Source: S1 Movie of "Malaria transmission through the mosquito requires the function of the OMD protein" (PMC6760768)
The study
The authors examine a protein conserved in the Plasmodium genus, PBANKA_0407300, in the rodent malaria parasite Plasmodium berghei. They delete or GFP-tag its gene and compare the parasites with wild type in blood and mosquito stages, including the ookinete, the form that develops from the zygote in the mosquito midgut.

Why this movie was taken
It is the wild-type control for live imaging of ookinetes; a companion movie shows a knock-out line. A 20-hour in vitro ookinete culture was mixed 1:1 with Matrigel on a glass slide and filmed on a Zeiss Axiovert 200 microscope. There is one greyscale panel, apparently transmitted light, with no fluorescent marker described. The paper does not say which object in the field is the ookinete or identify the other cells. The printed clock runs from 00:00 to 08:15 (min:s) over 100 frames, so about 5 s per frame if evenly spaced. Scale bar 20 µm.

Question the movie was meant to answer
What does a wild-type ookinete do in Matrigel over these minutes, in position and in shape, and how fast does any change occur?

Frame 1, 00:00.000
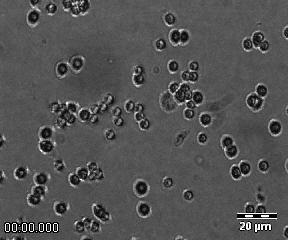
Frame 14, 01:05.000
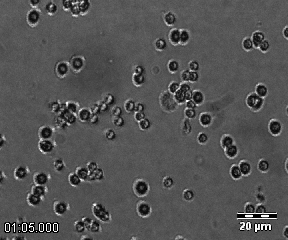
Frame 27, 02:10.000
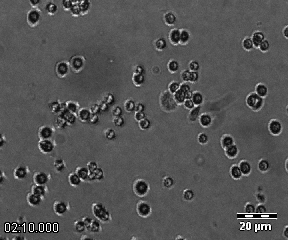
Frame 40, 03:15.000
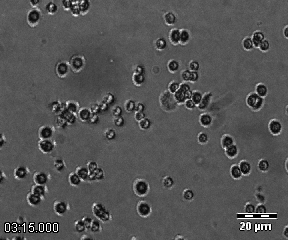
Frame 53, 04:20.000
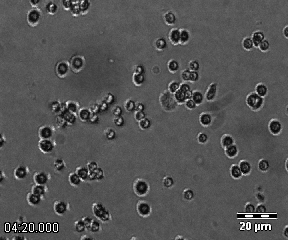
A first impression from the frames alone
A red-cell-like cell loses its contrast within about 5-10 s of contact with the ookinete tip. Seen: the cell is intact at 01:05 when the tip reaches it. It is a faint patch in the same place at 01:10, is gone by 01:15-01:20 and never returns. No similar loss is evident among the other rounded cells. Known: a red cell that loses haemoglobin becomes nearly invisible in transmitted light, and ookinetes carry secretory organelles used to cross host cells. Inference: contact probably lysed the cell, by force or by secreted membrane-active products. This would be a host-cell-damaging action on a red cell, which ookinetes are not known to need. It is one event only, and a sudden slip out of focus remains possible.

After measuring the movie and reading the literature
Blood-like cell vanishes when malaria ookinete touches it
In one wild-type movie, one of three round cells touched by a gliding malaria ookinete disappears within about 5-10 seconds while the other two survive; bursting of a red blood cell is the likeliest reading, but neither the cell's identity, nor bursting, nor the cause is tested.

Untested first: no z-stack, dye or second scored ookinete exists here, so bursting, its cause and the cell's identity cannot be shown.

What is seen is firm. A wild-type Plasmodium berghei ookinete glides toward a cluster of round cells. The lowest, about 5 µm across and like its red-cell-like neighbours, is intact at 01:05, a faint patch at 01:10 and absent from 01:15 to the end. Local contrast halves in one frame; later the site has the mean intensity of blank gel, with no ghost in the part that can be judged. In 64 detections away from the event, the largest one-frame fall was to 0.79, against about 0.47 here. There is no splice, drift or focus jump.

The count is one lost of three touched, from one ookinete in one movie. The small neighbour and a dark cell, touched at about frames 26-36 and 26-51, both survived. Contact is therefore not sufficient. The neighbour did lose some contrast (27 to 21), as some untouched cells also did.

The first reader's timing needs care. The target shifted sideways before visible contact, more than reference cells, then was pushed upward; the cell above moved up and sprang back after the loss. The loss took 5-10 s; the delay from first touch is unknown.

I favour rupture provoked by the ookinete (about 62%): a remnant stays in place for one frame, no displaced or blurred copy appears, and no untouched tracked round cell was lost in either movie. The main rival, about 27%, is that a loosely held cell was knocked out of the focal plane. Its early shifting and the missing ghost fit that. Absorbance cannot decide, because the halo cancels the signal even for intact cells. The mutant movie is no contact control: its ookinete does not travel and touches nothing.

If it burst, simple pressing on a fragile cell from a 20-hour culture may be enough; secretion and penetration are guesses. CelTOS did not disrupt cells from outside.

The source paper reports only speed and stretching (also Figs 1 and 3). The nearest known result is irreversible damage to midgut cells during ookinete crossing; perforin-like proteins are needed for passage and recombinant domains lyse erythrocytes. What would be new is a blood cell as the target. I found no such report in open papers. It merits scoring contacts in many movies, with a soluble red-cell dye and z-stacks.

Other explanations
1. Dislodged out of the focal plane by the push, about 27%. For: one focal plane; cell loosely held and already shifting; neighbour recoils; no ghost left. Against: no translated or defocused image in frames 15-18 or later; it must leave the visible depth in 5-10 s in a gel, while other out-of-focus objects remain visible as shadows. Absorbance cannot settle it: the halo nearly cancels the summed deficit even of intact cells.
2. Spontaneous lysis coinciding with contact, about 8%. For: 20-h culture, faint ghost-like objects in field, 2 of 3 touched cells unharmed. Against: no untouched round cell lost in S1 or S2.
3. Target is a parasite stage (gamete or zygote), not a red cell; an identity question overlapping the above, perhaps 15%. It looks like the neighbouring small cells but there is no marker.
4. Uptake or concealment by the ookinete, about 2%: it leaves and the place is empty.
5. Splice, drift, global focus or compression, about 1%: checks speak against it.

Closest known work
Nearest: PMC7471008 (opened by passages): live ookinetes cross mosquito midgut cells in 60-120 s and damage them irreversibly. Same: a cell contacted by a motile ookinete is damaged. Differs: epithelial cell, slow death and extrusion. Left as new, if confirmed: abrupt loss of a blood-like cell in the path of a cultured ookinete.
PMC4286792 (opened by passages): 3D gliding; states that the invaded midgut cell is lysed; no red-cell lysis in the passages found.
PMC6089593 (opened by passages): PPLP4 needed for midgut passage; ookinetes filmed in Matrigel at 5 s/frame; PPLP2 disrupts the red-cell membrane at gamete egress; no contact lysis in the passages found.
PMC1916484 (opened by passages): PPLP5 needed for midgut invasion; no red-cell assay found.
PMC7105882 (opened by passages): recombinant perforin-like domains lyse erythrocytes and affect bystanders; no ookinete.
PMC5132341 (opened by passages): CelTOS did not disrupt macrophages from outside, which argues against secreted CelTOS alone.
PMC3402405, PMC8296654 (opened by passages): ookinete motility; nothing on red-cell damage found.
No paper found describes an ookinete lysing a red cell; the search covered open-licensed titles and abstracts only.

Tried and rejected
Integrated light deficit as a haemoglobin measure: halo cancels it even for intact cells. Automated ookinete segmentation: locked on other cells; a second version gave halo-biased tips, so no speed or first-touch time is claimed. Displaced or defocused copy: none found. Residual ghost: none above blank gel in the half not covered by the neighbour's halo. Further losses at (80,187), (150,41), (122,138): cells still present. S2 minimum end ratio 0.45 is the mutant ookinete itself. S2 as contact control: rejected, no contact. Other contacts as replicates: 2 of 2 further touched cells survived, which counts against contact being sufficient.

